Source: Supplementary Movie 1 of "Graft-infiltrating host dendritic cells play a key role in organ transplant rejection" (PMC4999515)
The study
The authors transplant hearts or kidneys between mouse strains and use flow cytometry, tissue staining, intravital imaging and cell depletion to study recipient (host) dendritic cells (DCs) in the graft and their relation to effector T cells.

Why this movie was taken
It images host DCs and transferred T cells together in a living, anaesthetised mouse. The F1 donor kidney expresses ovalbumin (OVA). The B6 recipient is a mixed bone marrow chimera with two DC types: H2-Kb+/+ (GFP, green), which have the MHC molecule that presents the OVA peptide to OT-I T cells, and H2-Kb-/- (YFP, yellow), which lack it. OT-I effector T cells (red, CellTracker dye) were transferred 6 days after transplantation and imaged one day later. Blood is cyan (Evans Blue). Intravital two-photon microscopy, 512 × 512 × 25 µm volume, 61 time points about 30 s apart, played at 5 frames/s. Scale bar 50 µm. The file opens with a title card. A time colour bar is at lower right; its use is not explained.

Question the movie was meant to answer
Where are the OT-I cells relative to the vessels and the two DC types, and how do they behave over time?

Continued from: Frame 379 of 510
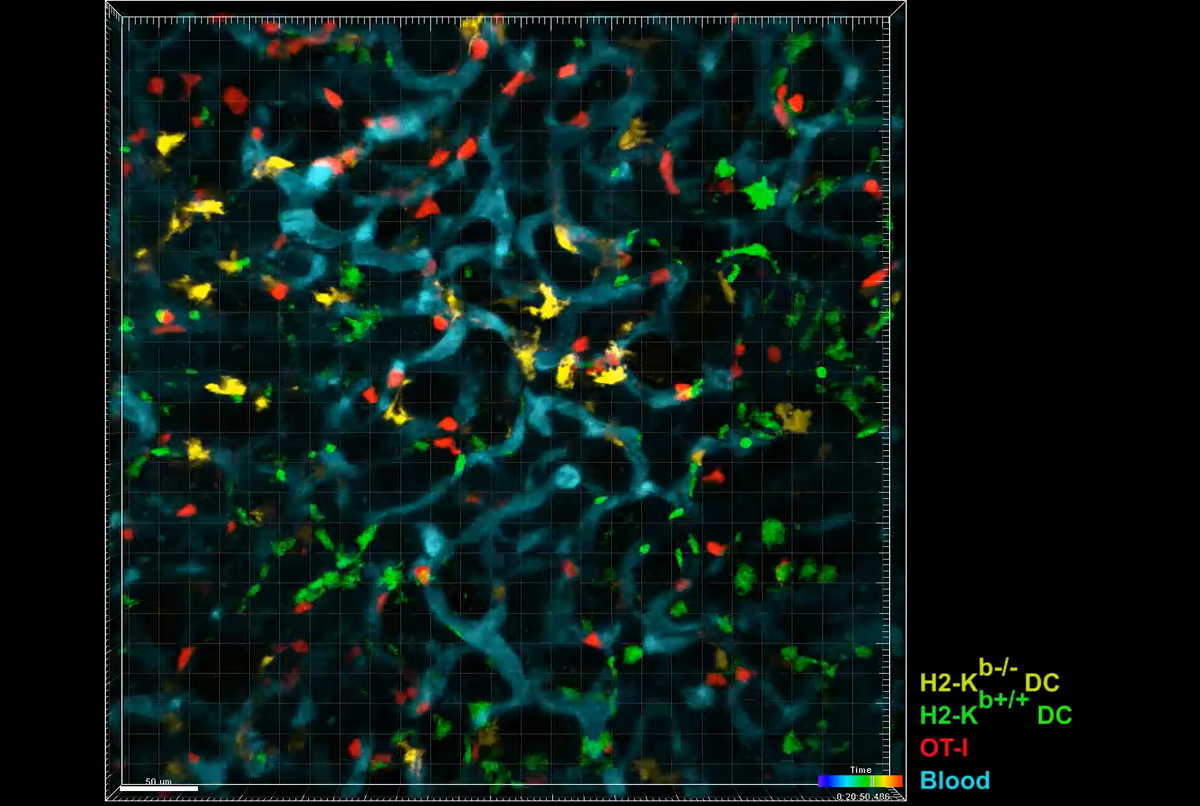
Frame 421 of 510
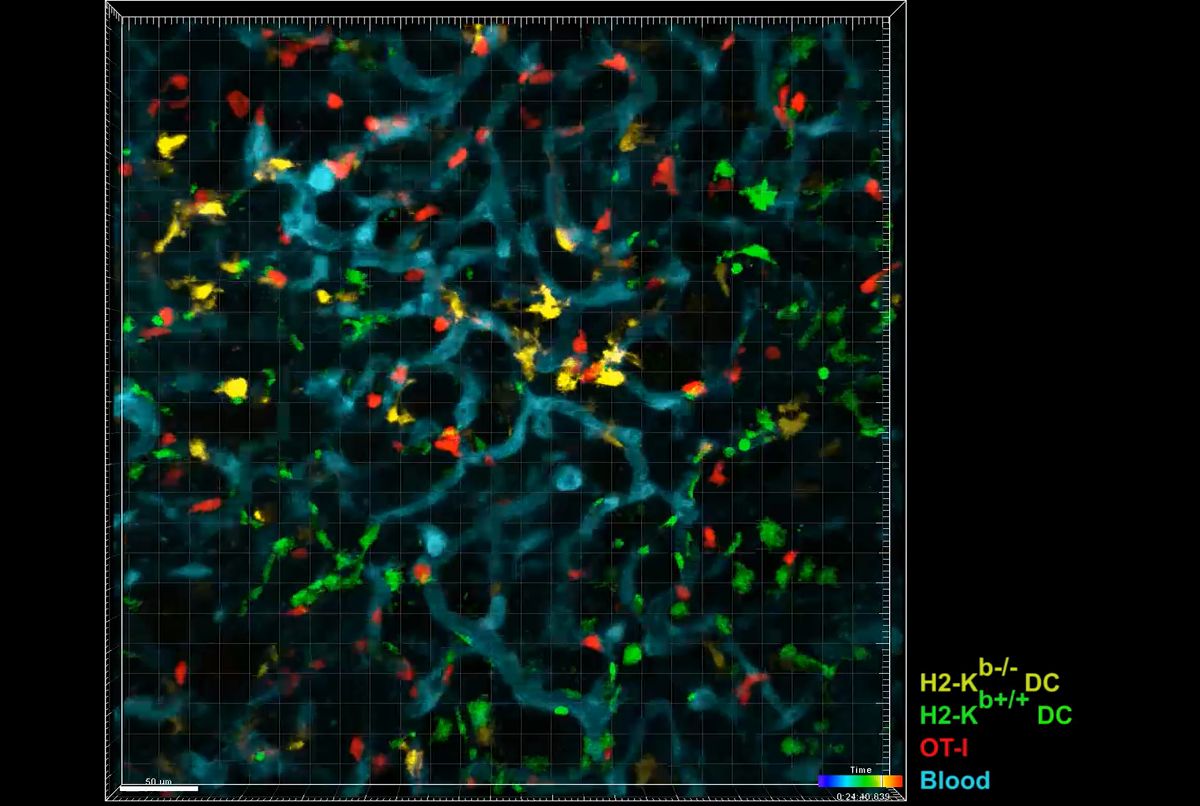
The slender GFP DC completes its approach and reaches the OT-I pair below the centre within about a minute, ending a crawl at about 6 µm per minute. Its profile spreads along the pair for another two minutes or so and comes to overlie the upper cell, then shrinks to fragments while the T cells remain and bunch into one compact mass. The DC may have been sampling or moving past at another depth. The T cells were already holding before it arrived, but between two other GFP profiles that have flanked them for over ten minutes, so their persistence could still reflect peptide recognition.

Near the top, the two converging OT-I cells touch, then part within about three minutes, so that meeting was transient, and the crawler that had followed the curved capillary turns back and retraces about 30 µm of it. In the central YFP cluster, by contrast, OT-I signal lengthens between two YFP DCs, showing close, active association without H2-Kb on those DCs. The OT-I cell beyond it has now stayed with its GFP DC for about ten minutes; that DC's profile shrinks, but the two still overlap. The left YFP DC that had stretched out rounds up again, fitting reversible process extension.

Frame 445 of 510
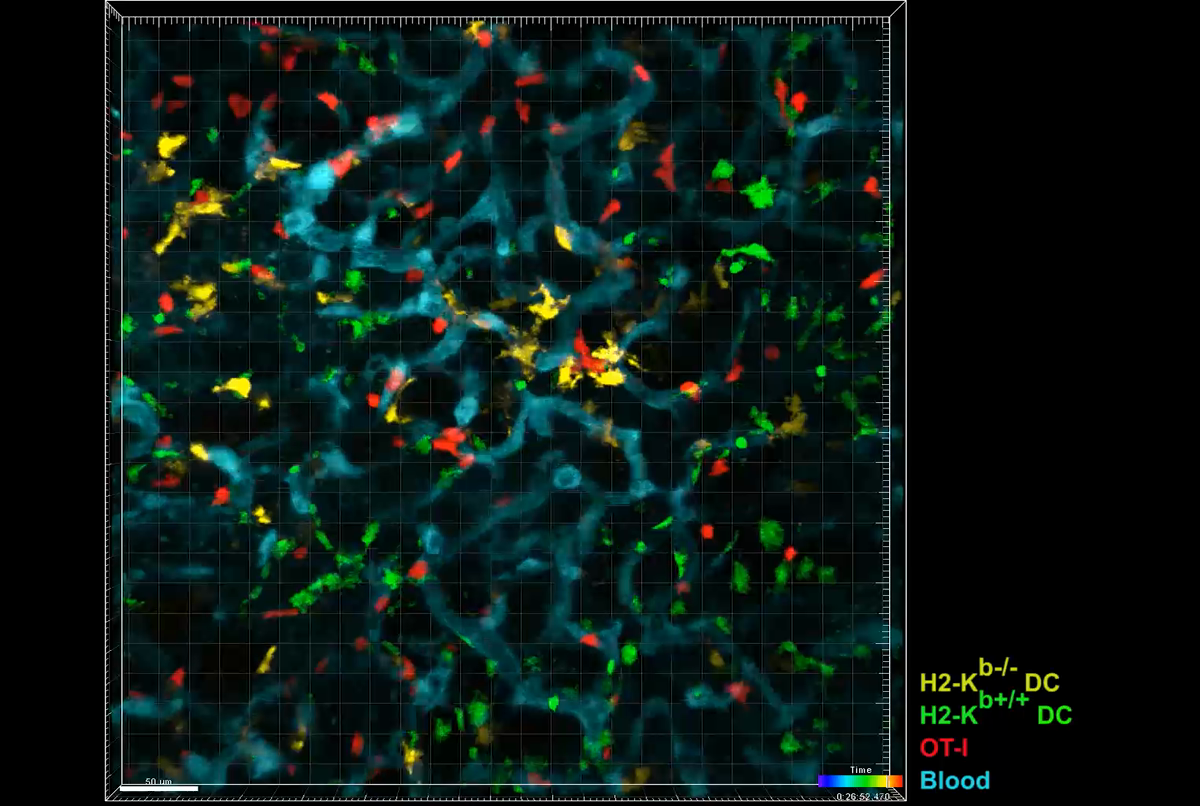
OT-I effectors are gathering more tightly at two sites that differ in DC type, over 2.2 minutes. Below the centre, the compact OT-I mass holds after most of the slender GFP DC's profile has gone, and a single OT-I cell closes nearly 20 µm along a capillary to reach its edge. GFP profiles remain on both sides of the mass, so antigen could still be read, but mutual attraction by chemokines or a shared interstitial gap would also gather cells. In the central YFP cluster, two OT-I bodies lengthen into a continuous signal between the DCs, again without H2-Kb on those DCs.

YFP DCs are also reshaping. One left of centre loses a side lobe but keeps its long thin process along a tubule's margin to the OT-I cell at the capillary bend, a contact that has lasted about ten minutes. Meanwhile a top OT-I cell crawls about 18 µm round the bend of its capillary, so motility persists. Late changes in vessel profiles mean some of the apparent joining may reflect depth drift.

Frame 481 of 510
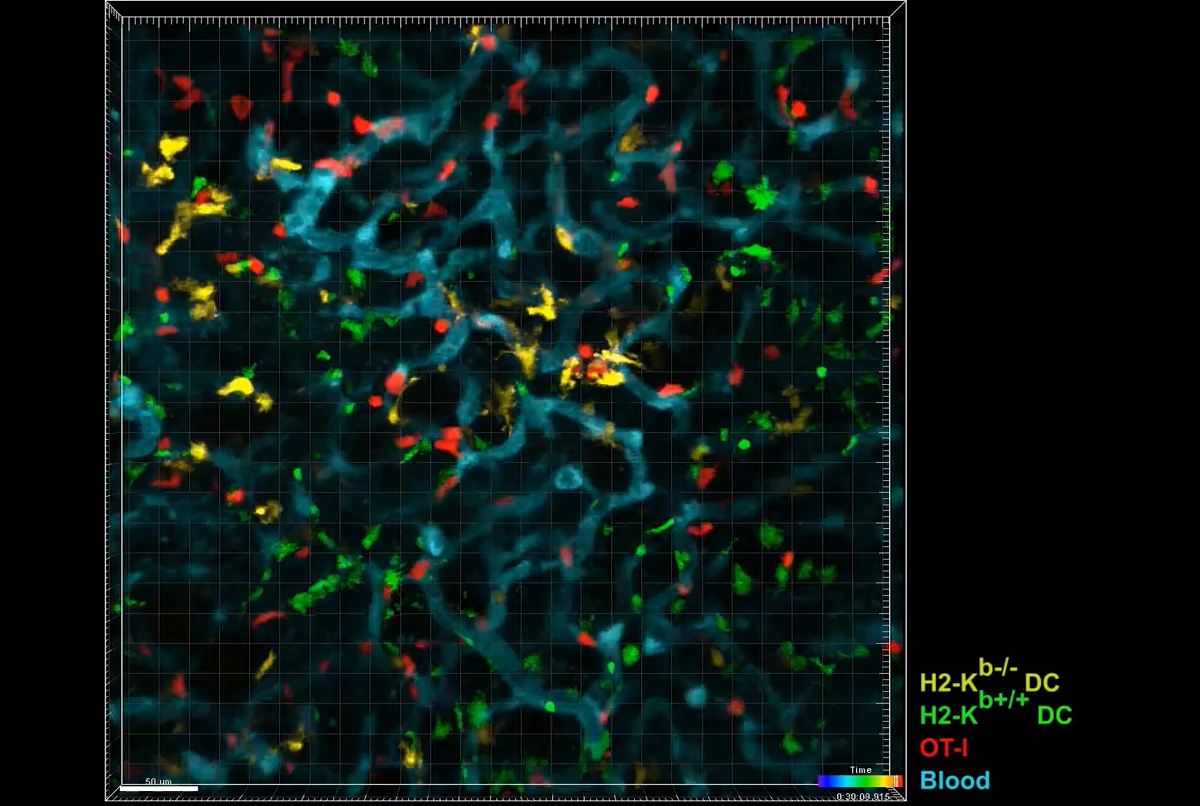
OT-I effectors stay in contact with both DC types, but the two tight gatherings now loosen over about 3.3 minutes. In the central YFP cluster, the continuous OT-I signal resolves into separate compact bodies, one at the cluster's upper edge and others still between the DCs. So that lengthening was probably T cells reshaping while crowded together. They remain there without H2-Kb on those DCs.

Below the centre, the OT-I mass stays, but the cell that had just joined its edge passes on to a GFP DC, overlaps it for about two minutes, then elongates off its far end, leaving a gap of roughly 15 µm from the mass. H2-Kb on that DC did not arrest it. Beyond the YFP cluster, the OT-I cell held by a GFP DC for about 15 minutes lets go and slides about 10 µm along a capillary toward the YFP DCs, so even prolonged retention can end in renewed crawling.

At the capillary bend, the long-held OT-I cell stretches along the vessel and then gathers with much less Evans Blue over it. It may be leaving the blood, but a depth change would look alike. Near the upper-left vessel, OT-I cells stretch along or across the dye margin, fitting crawling on endothelium or crossing it.

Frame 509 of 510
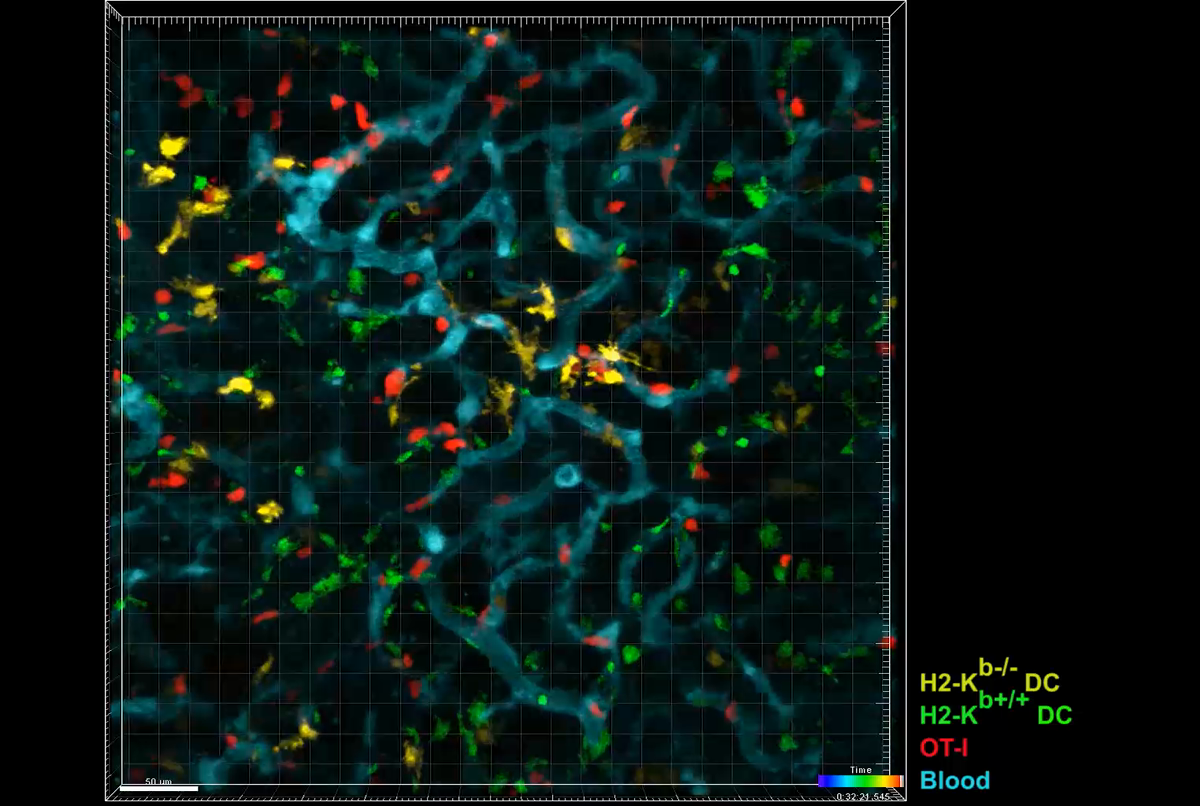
OT-I effectors close the recording still exploring, and the gathering below the centre loosens over these 2.2 minutes. Its compact mass opens into separate bodies while a neighbour edges closer, and the cell that had crawled off stretches out and travels about another 20 µm along a capillary. The cell released from the GFP DC beyond the YFP cluster also slides on along its vessel. In these cells, release from retention seems to be followed by renewed migration.

At the upper-left vessel, one OT-I cell extends off the dye margin while others line up along the wall, fitting perivascular crawling or exit from blood, though stacked depths leave this open. Near the top, the crawler continues round its capillary for roughly 23 µm toward a dim YFP DC, back close to where it began this circuit more than 25 minutes ago.

OT-I cells remain in the central YFP cluster, and another lengthens over mixed GFP and YFP profiles to its left. By eye, then, effectors hold and move near both DC types; only contact durations measured in three dimensions, corrected for local DC density, could reveal an H2-Kb preference.

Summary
OT-I effectors patrol this rejecting kidney through narrow spaces between tubules and Evans Blue-filled capillaries, where both host DC types are present. At 0:00 the T cells are already widespread, consistent with homing before imaging. Most barely move: over five minutes more than half shift under 5 µm, and only about a tenth exceed 15 µm. The crawlers often follow capillaries; one passes a GFP DC near 9 min without stopping, follows a vessel loop, turns back near 20 min and retraces it. Long associations occur with both DC types. One OT-I cell stays by a compact YFP DC for about 13 min before being lost from view. Beside GFP DCs, one holds from 0:00 for about 18 min, another for about 13 min, and a third from about 15 to 30 min before crawling off. Most DC bodies stay put while their outlines change, probably sampling, but one GFP cell crawls about 70 µm in 11 min and meets an OT-I group near 21 min. That group stays as the GFP profile fragments, then loosens by 32 min. OT-I cells remain within the central YFP cluster to the end. Depth drift makes some arrivals, losses and shape changes uncertain.

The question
The movie answers this partly. OT-I cells lie along capillaries, in interstitial gaps and near both DC types (frames 153, 259, 361, 509). Many appear extravascular, but a projection through 25 µm cannot prove it, and at least one fills a capillary's width and interrupts the dye, as a cell lodged in the lumen would (frames 205-361). They mix crawling, brief encounters and long retention. Frame 259 shows a crawler leaving a GFP DC; frames 153-361 show an OT-I cell held at a GFP DC's foot, then separating; frames 313-481 show another held by a GFP DC and released. Frames 153-289 and 361-509 show persistence beside YFP DCs. By eye, I see no H2-Kb preference, and a flat count finds OT-I cells near GFP DCs no more often than chance. This does not rule one out: contacts were not measured in three dimensions, and OT-I overlapping GFP can look like YFP. In the paper's Supplementary Movie 2, one OT-I cell stays against a GFP DC outside a vessel for 32 min, so very long cognate-type contacts do occur.

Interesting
1. OT-I cells linger within the central YFP cluster (frames 259-509). Chemokines, a confined space, antigen on nearby F1 cells or donor MHC acquired by these DCs, as described for recipient DCs after grafting [PMC6230624], could hold them. I am confident of the association, not the cause. Staining YFP DCs for donor H2-Kb, blocking chemokine receptors, and imaging T-cell calcium could separate these.

2. YFP DCs predominate on the left at first and GFP DCs on the right, but the contrast fades as the imaged depth drifts: the left half holds about 83% of YFP and 30% of GFP signal in frame 153, yet about 64% and 52% near the end (frames 493-509). Patchy recruitment or local proliferation could give small, depth-limited patches. Confidence is moderate for this field and low for the cause. Mapping whole grafts, EdU labelling and multicolour chimeras would test it.

3. Much OT-I behaviour follows vessels: one cell travels along a capillary loop and back (frames 217-509), another holds at a capillary bend throughout, and others line the upper-left vessel late on, one extending off its margin (frames 481-509). Some may be inside vessels, where endothelium from the F1 donor could itself display OVA on H2-Kb. Confidence is good for the paths, low for inside or outside. Endothelial and basement-membrane labels with three-dimensional tracking, then integrin blockade, would test it.

